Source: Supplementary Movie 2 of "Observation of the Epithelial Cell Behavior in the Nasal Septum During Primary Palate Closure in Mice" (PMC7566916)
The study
The authors culture explants of embryonic mouse palate and nasal septum and use live imaging, scanning electron microscopy and cell-death staining to study what the surface epithelium does around the time the facial processes fuse.

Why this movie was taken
It shows a secondary palate explant, filmed for comparison with the nasal septum explants that are the paper's main subject. Explants come from K14-GFP mice, in which the Keratin14 promoter drives GFP in epithelial cells (green); the underlying mesenchyme is not labelled. Single panel, fluorescence microscope, 10x or 20x objective; the methods give 26 z-planes at 10 µm steps. One image every 10 min for 8 h; the printed clock runs from 0:00 to 8:00 (h:min). Scale bar 100 µm. The exact embryonic age, the orientation of the tissue in the frame and whether an opposing palatal shelf was present are not stated for this movie.

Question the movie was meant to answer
How does the GFP-labelled epithelium on the surface of the secondary palate behave over 8 h in culture?

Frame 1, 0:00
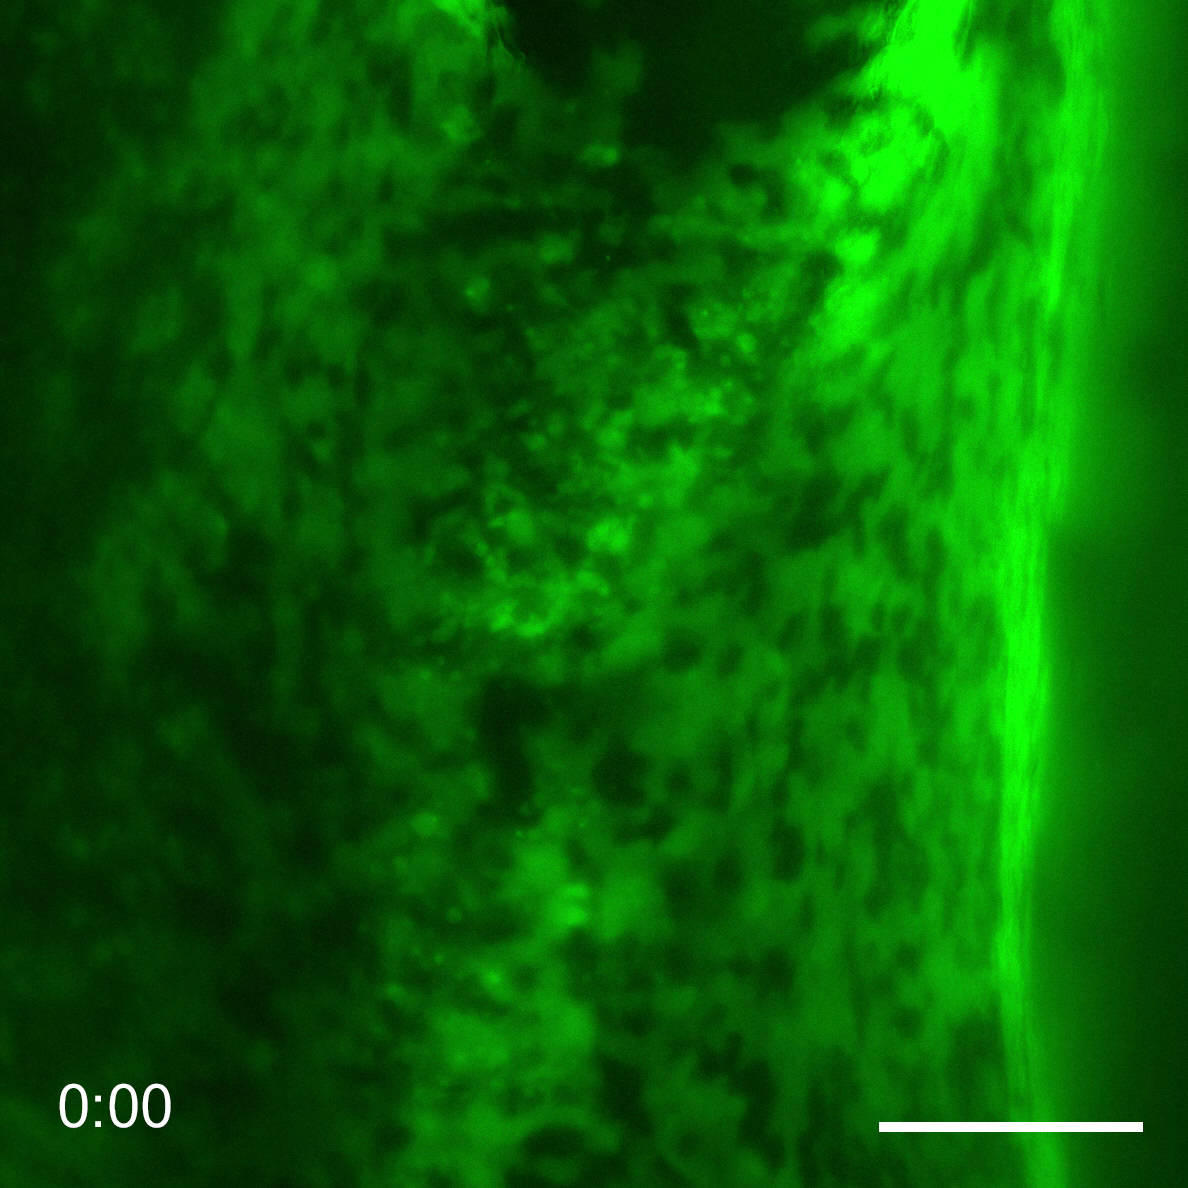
The secondary palate forms from two shelves, each a core of mesenchyme wrapped in a thin epithelium. That epithelium has a basal layer, where Keratin14 is typically active, beneath flat periderm cells. From other work, the epithelia of opposing shelves adhere into a midline seam, which is then cleared so the mesenchyme becomes continuous; cell migration, extrusion and apoptosis have all been implicated. K14-GFP reports only the epithelial side of this, so the movie can show whether the covering cells flow, rearrange, gather or break up over 8 h, but not what the mesenchyme does or, by itself, whether cells die.

At the start, the epithelium is an extensive but uneven covering. Along the explant's free margin it forms a smooth, strongly labelled band with streaks running parallel to the edge, suggesting elongated or aligned cells; part of that brightness probably comes from viewing a curved sheet edge-on. Inward, labelled patches alternate with dim ones, which could be thin or missing epithelium, lower reporter expression or tissue out of focus. Small bright grains and rounded bodies cluster in the interior, possibly rounded cells or debris from dying ones. Another strongly labelled mass borders an unlabelled gap. Whether the margin is the fusion-competent medial edge is unknown, and one frame cannot reveal movement.

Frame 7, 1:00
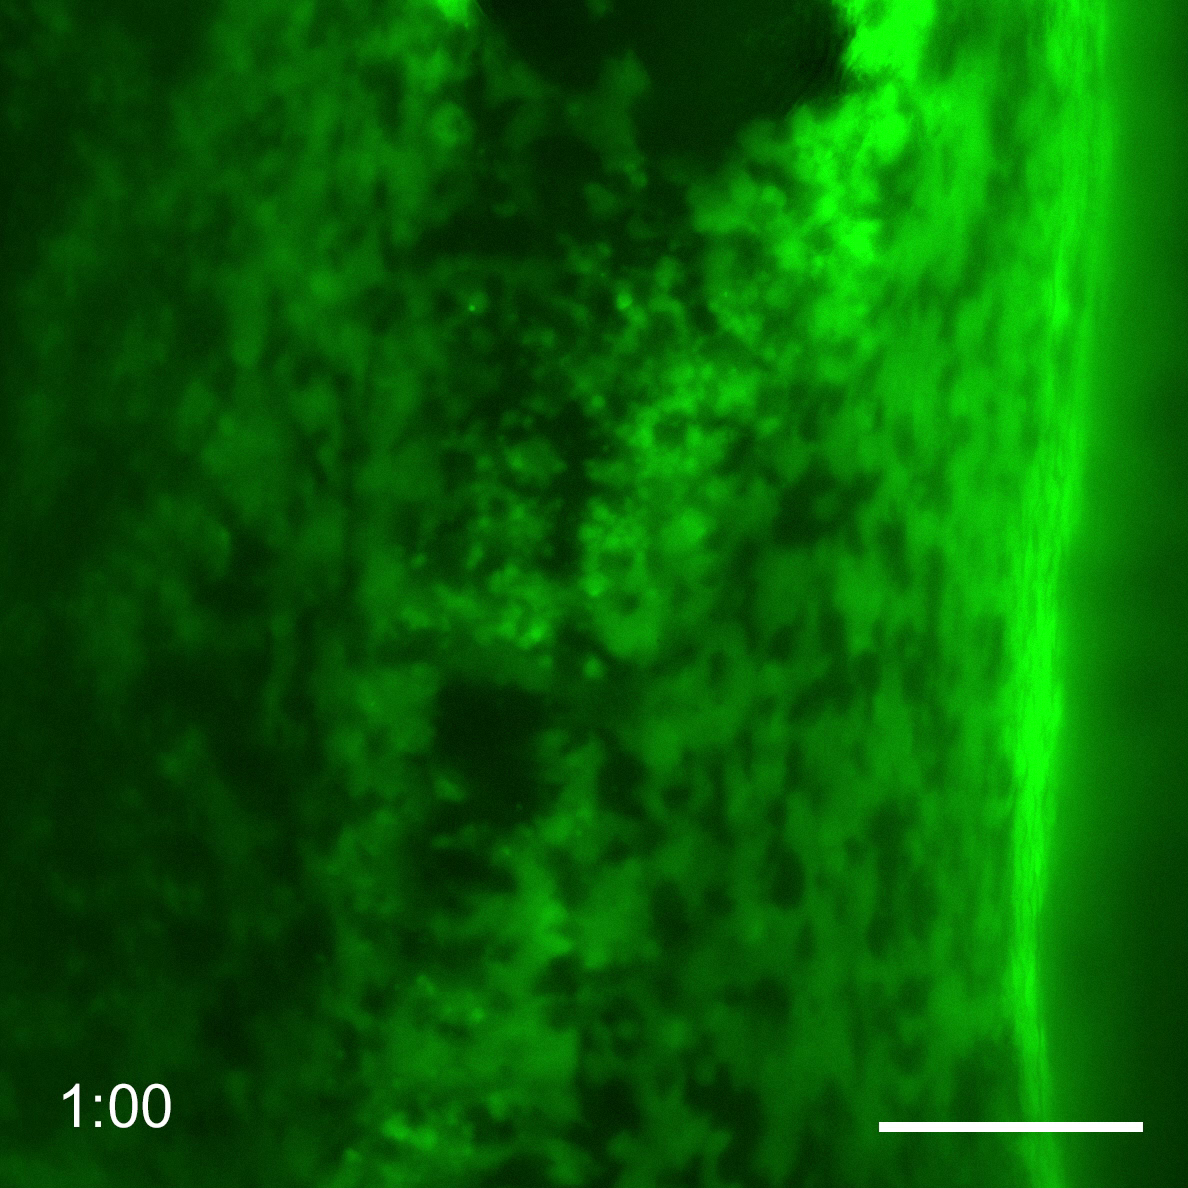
The epithelium is behaving differently by region: the interior becomes more broken up while the marginal sheet stays continuous. Beside the large unlabelled gap, the strongly labelled mass gradually changes from smooth streaks into a lumpy cluster of cell-sized bodies, and the granular interior zone resolves into more separate grains and small rings around dim centres. Together these suggest that K14-GFP cells are rounding up and loosening from neighbours. In other cultured shelves of this mouse line, epithelial bulging and cell-cell gaps precede clearing of the medial edge (PMC6562562). A slow focus drift could produce some of the sharpening, and GFP alone cannot say whether the grains are dying cells.

A dim area below the granular zone widens to roughly 45 µm, with a sharper border, as the sheet is drawn apart around it: the epithelium below and on its inner side moves about 5–10 µm away from the margin, while the marginal band, still streaked, shifts outward by 6–8 µm up to 0:30 and then eases back slightly. Much of the tissue also shifts together by about 5–10 µm along the margin, probably settling or stage drift, but a shared shift cannot produce the divergence.

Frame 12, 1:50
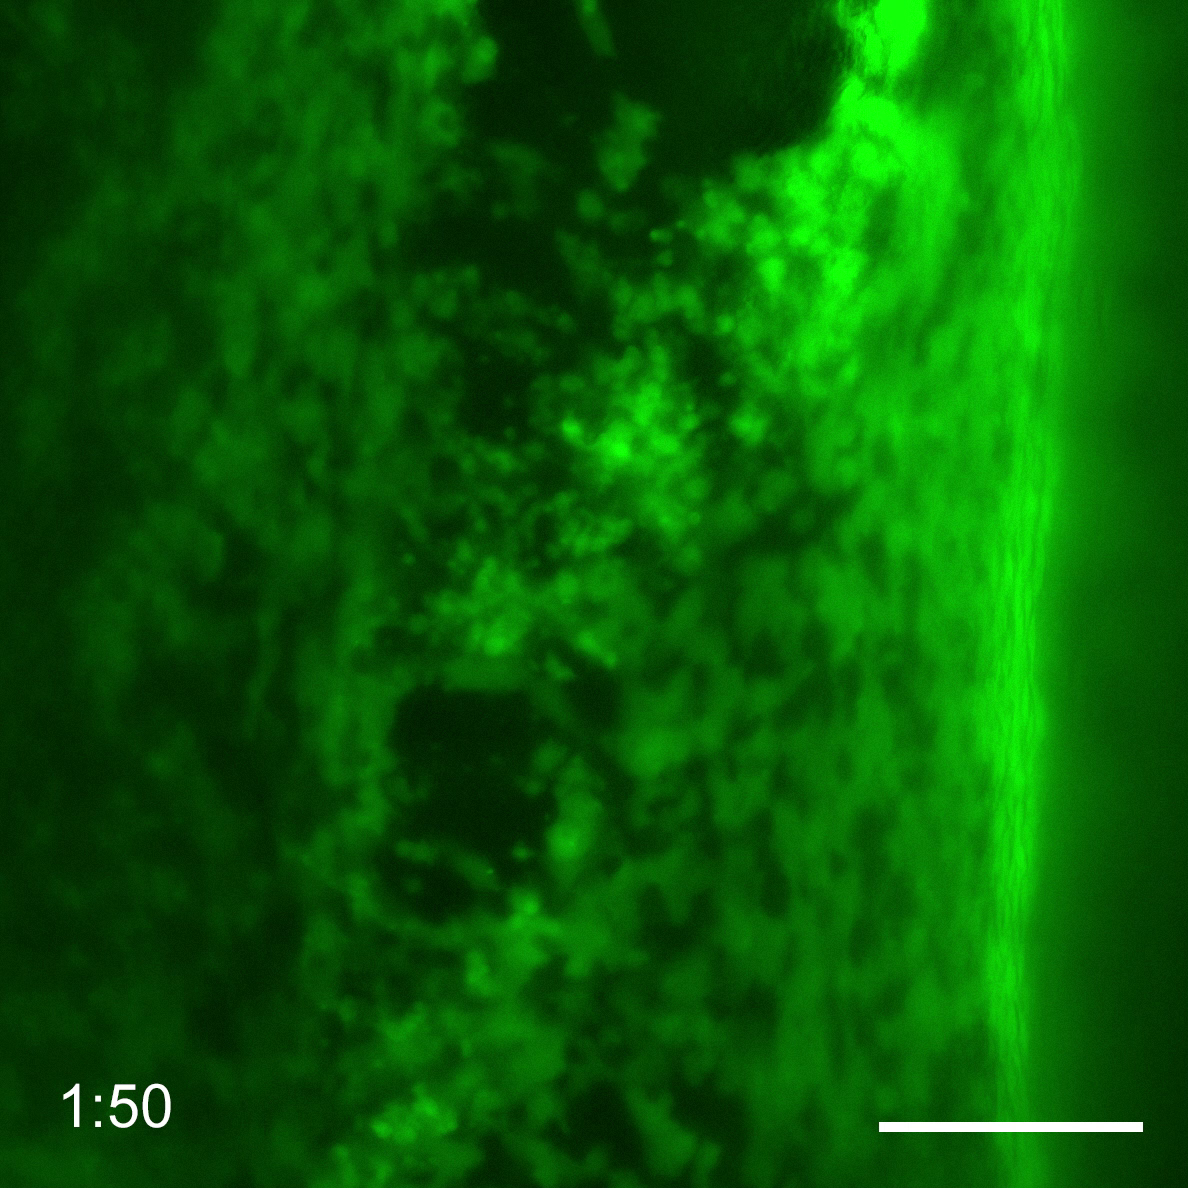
The interior epithelium is now pulling together into clusters, opening bare-looking gaps between them. The scattered K14-GFP grains gather steadily into brighter clumps of rounded, cell-sized bodies, and a dim cleft separates the largest clump from the strongly labelled mass beside the big gap. Below them, the dim opening widens from about 40 to 60 µm and merges with the smaller one beneath it. A small island at the edge of the big gap becomes isolated and shifts about 13 µm toward the clusters.

This fits cells that keep some adhesion to one another while losing their hold on the surrounding sheet or underlying tissue, so that contraction bunches them up. Piling up would also brighten the clumps without more reporter expression; death or extrusion remains possible.

The margin stays continuous but moves inward by roughly 8–10 µm, a reversal that argues against the sustained swelling I suggested earlier. The opposite sheet near the openings moves the same way by 4–9 µm, and tissue farther off by only 1–3 µm, so part of the shift is shared. What drift cannot explain is that the sheet beside the big gap also slides 10–13 µm along the margin while its far end slides only about 3 µm: the marginal sheet is starting to shorten along its length.

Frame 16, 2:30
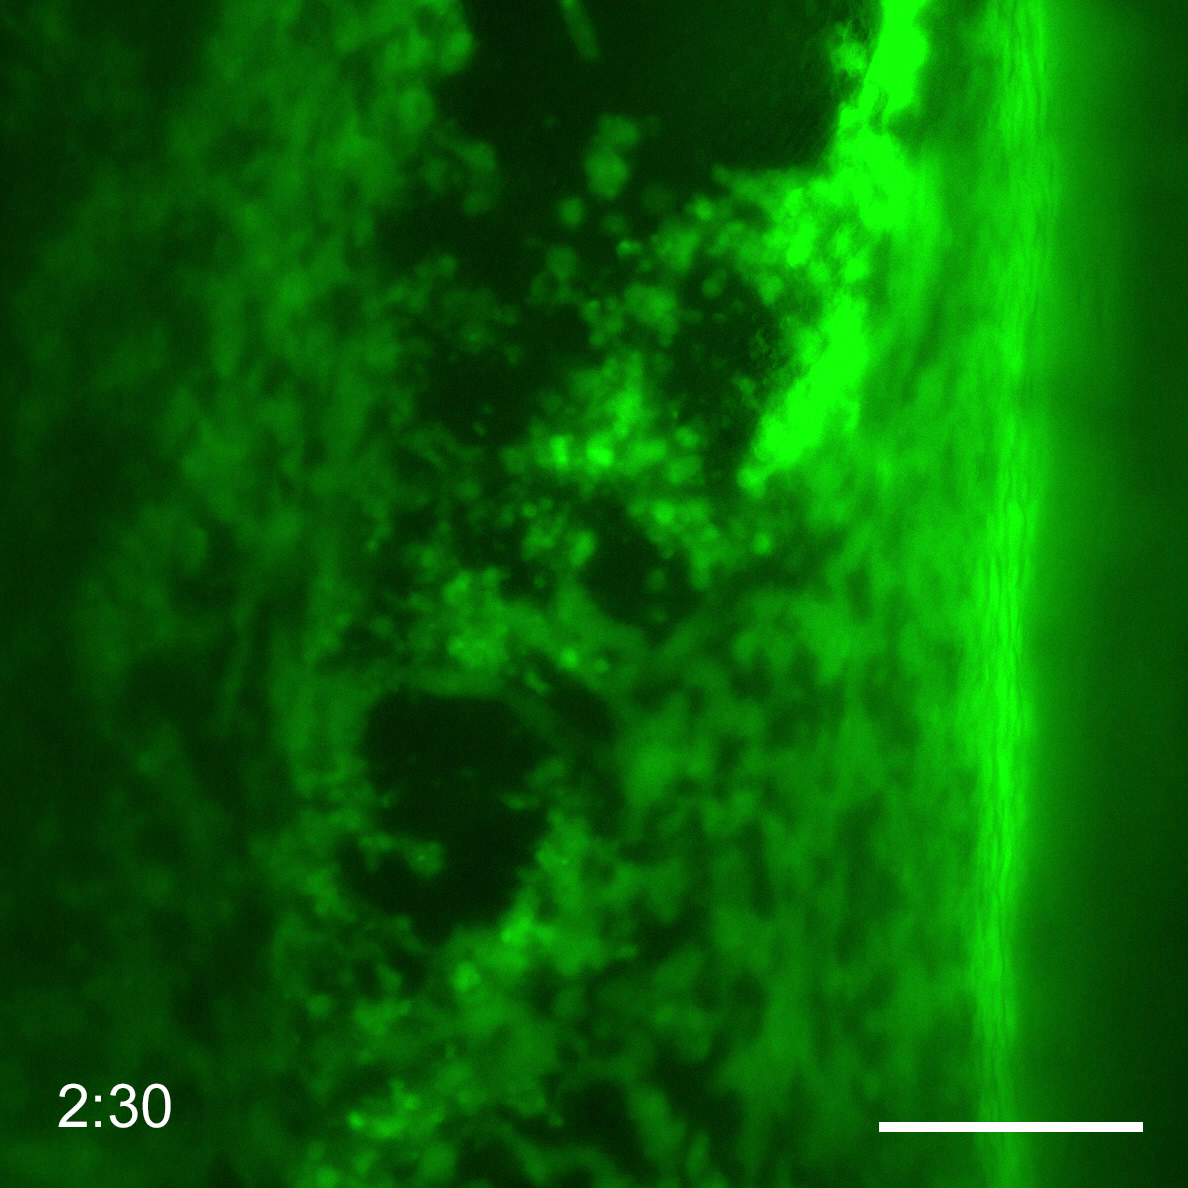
The epithelium is breaking apart by retraction: K14-GFP cells beside the big gap draw together into a dense ridge about 75 µm long, and the cleft between them and the central clump widens to roughly 35 µm. The ridge gathers most visibly from 2:10 to 2:20. This resembles a free epithelial edge contracting, thickening or curling under tension; stacked cells would account for the brightness without new reporter expression.

The marginal sheet shortens along its length as this happens. Tissue beside the big gap slides about 13–15 µm along the margin, carrying the ridge with it, so much of the roughly 20 µm travel of a bright body at the ridge tip is motion shared with the sheet. The far end of the same sheet slides about 4 µm the opposite way. Converging ends point to contraction of the tissue and cannot be produced by drift; tilt could add to it. The marginal band stays intact.

The central clump frays into separate rounded bodies, and a new hole, about 40 µm across, opens below it. The larger opening farther down also grows to about 70 by 90 µm as the opposite sheet draws back 6–10 µm. The loose bodies have probably lost adhesion, but whether they are dying is unknown.

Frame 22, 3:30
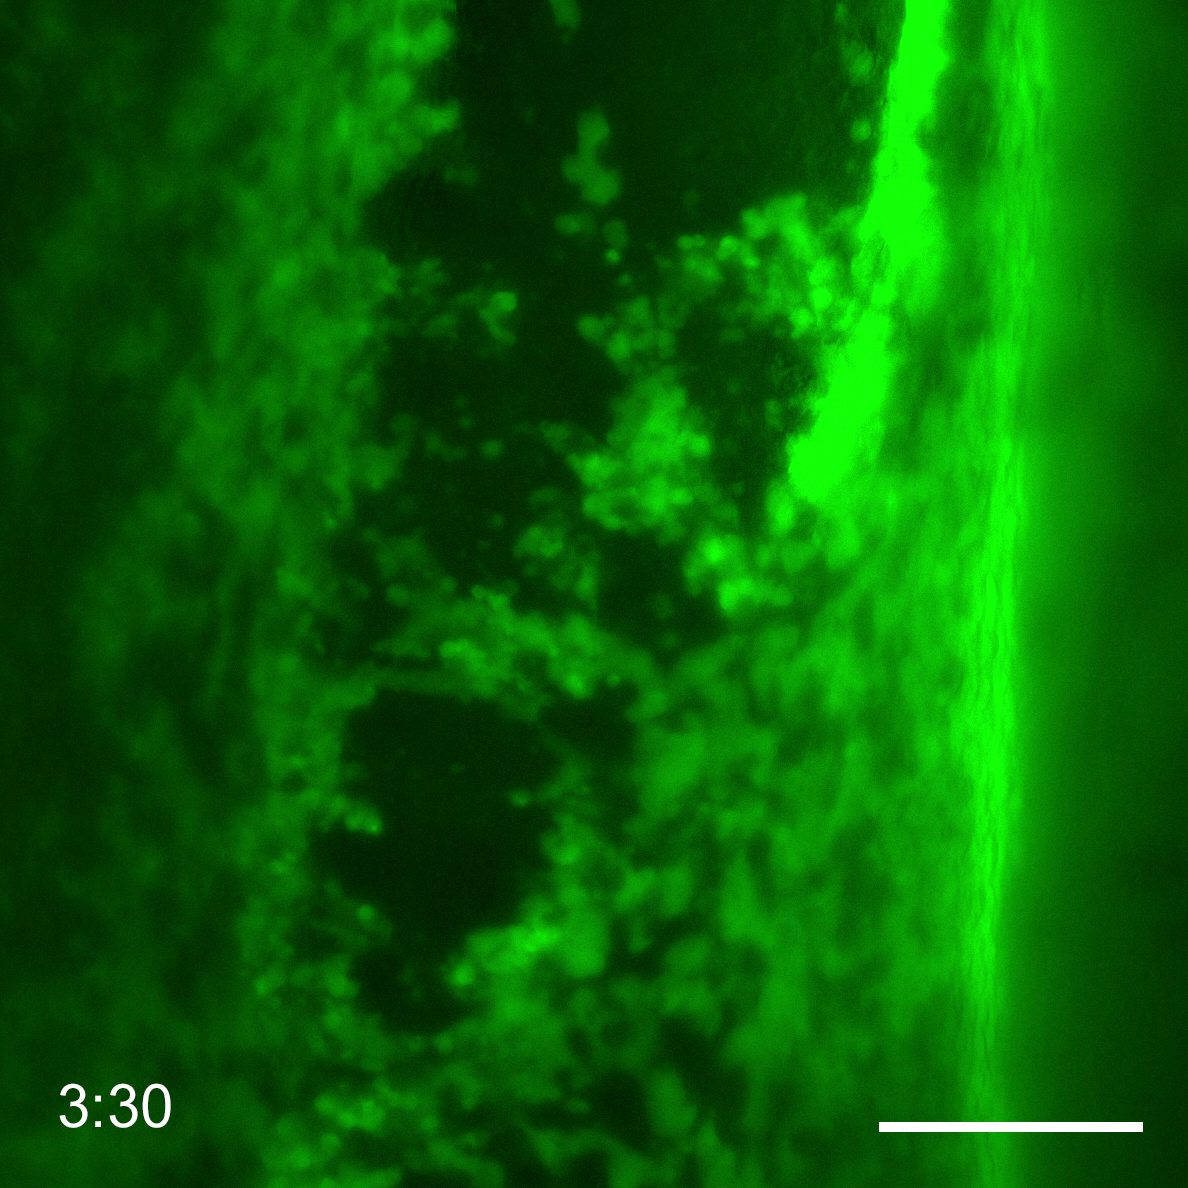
The epithelium is now parting along a broken line roughly parallel to the margin, with its two sides retracting in opposite directions. Beside the big gap, the dense ridge of K14-GFP cells shifts 15–20 µm toward the margin and straightens, while the opposite sheet draws back and its fringe clears. The two sides also shear: ridge tissue slides another 10 µm along the margin, and the opposite sheet slides 6–10 µm the other way. Between them, the lower opening enlarges to about 90 by 120 µm as its far edge recedes and takes in a small cell island. The margin does not move outward with the ridge, so drift alone cannot explain this divergence. Release of tension in a contractile sheet could, and so could active retreat of the edges: in unpaired shelves of this mouse line, epithelium moves en masse away from exposed mesenchyme and ROCK inhibition reduces the clearing (PMC6562562).

The central cells tighten into a compact clump by about 3:00, then travel with the ridge, so the cleft between them stops widening. A smaller cluster closes on the ridge tip. Persistent contacts, perhaps including strands too dim to see, may tow these cells; active crawling is another possibility. A thin labelled strand still bridges tissue above the lower opening, so separation remains incomplete, and nothing here establishes cell death.

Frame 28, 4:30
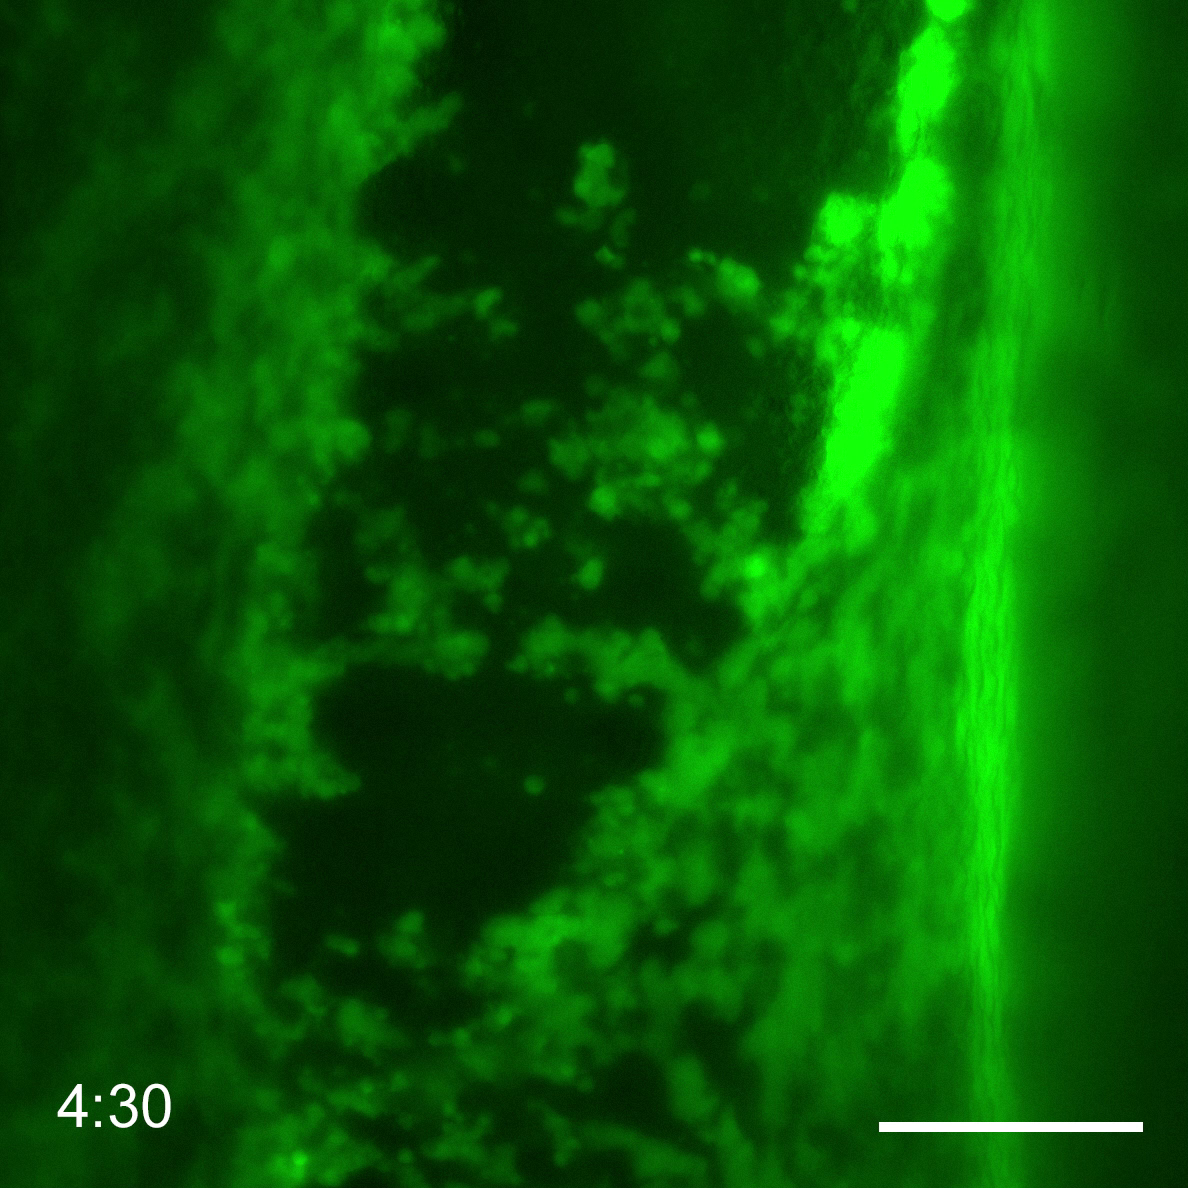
The sheet is still tearing along the same line, and the remaining cell-cell links are now the points of failure. A lacy group of K14-GFP cells hanging from the dense ridge thins at its outer side, then between 4:00 and 4:10 collapses into a bright knob against the ridge, leaving a small cluster stranded in the gap. That abruptness suggests recoil after contacts gave way, rather than crawling. The ridge itself shifts about 10 µm toward the margin and splits into lumpy segments.

The central clump does not follow; it loosens into separate rounded bodies, linked to the ridge-tip cluster by a chain of cells. The towing I proposed earlier has therefore weakened or stopped for most of this clump.

The lower opening absorbs its smaller neighbour, reaching about 130 µm across, and the bridging strand above shows a narrow break by 4:30. The opposite sheet recedes roughly 10–15 µm while the margin barely moves. Spikes on its receding fringe could be retraction remnants or protrusions.

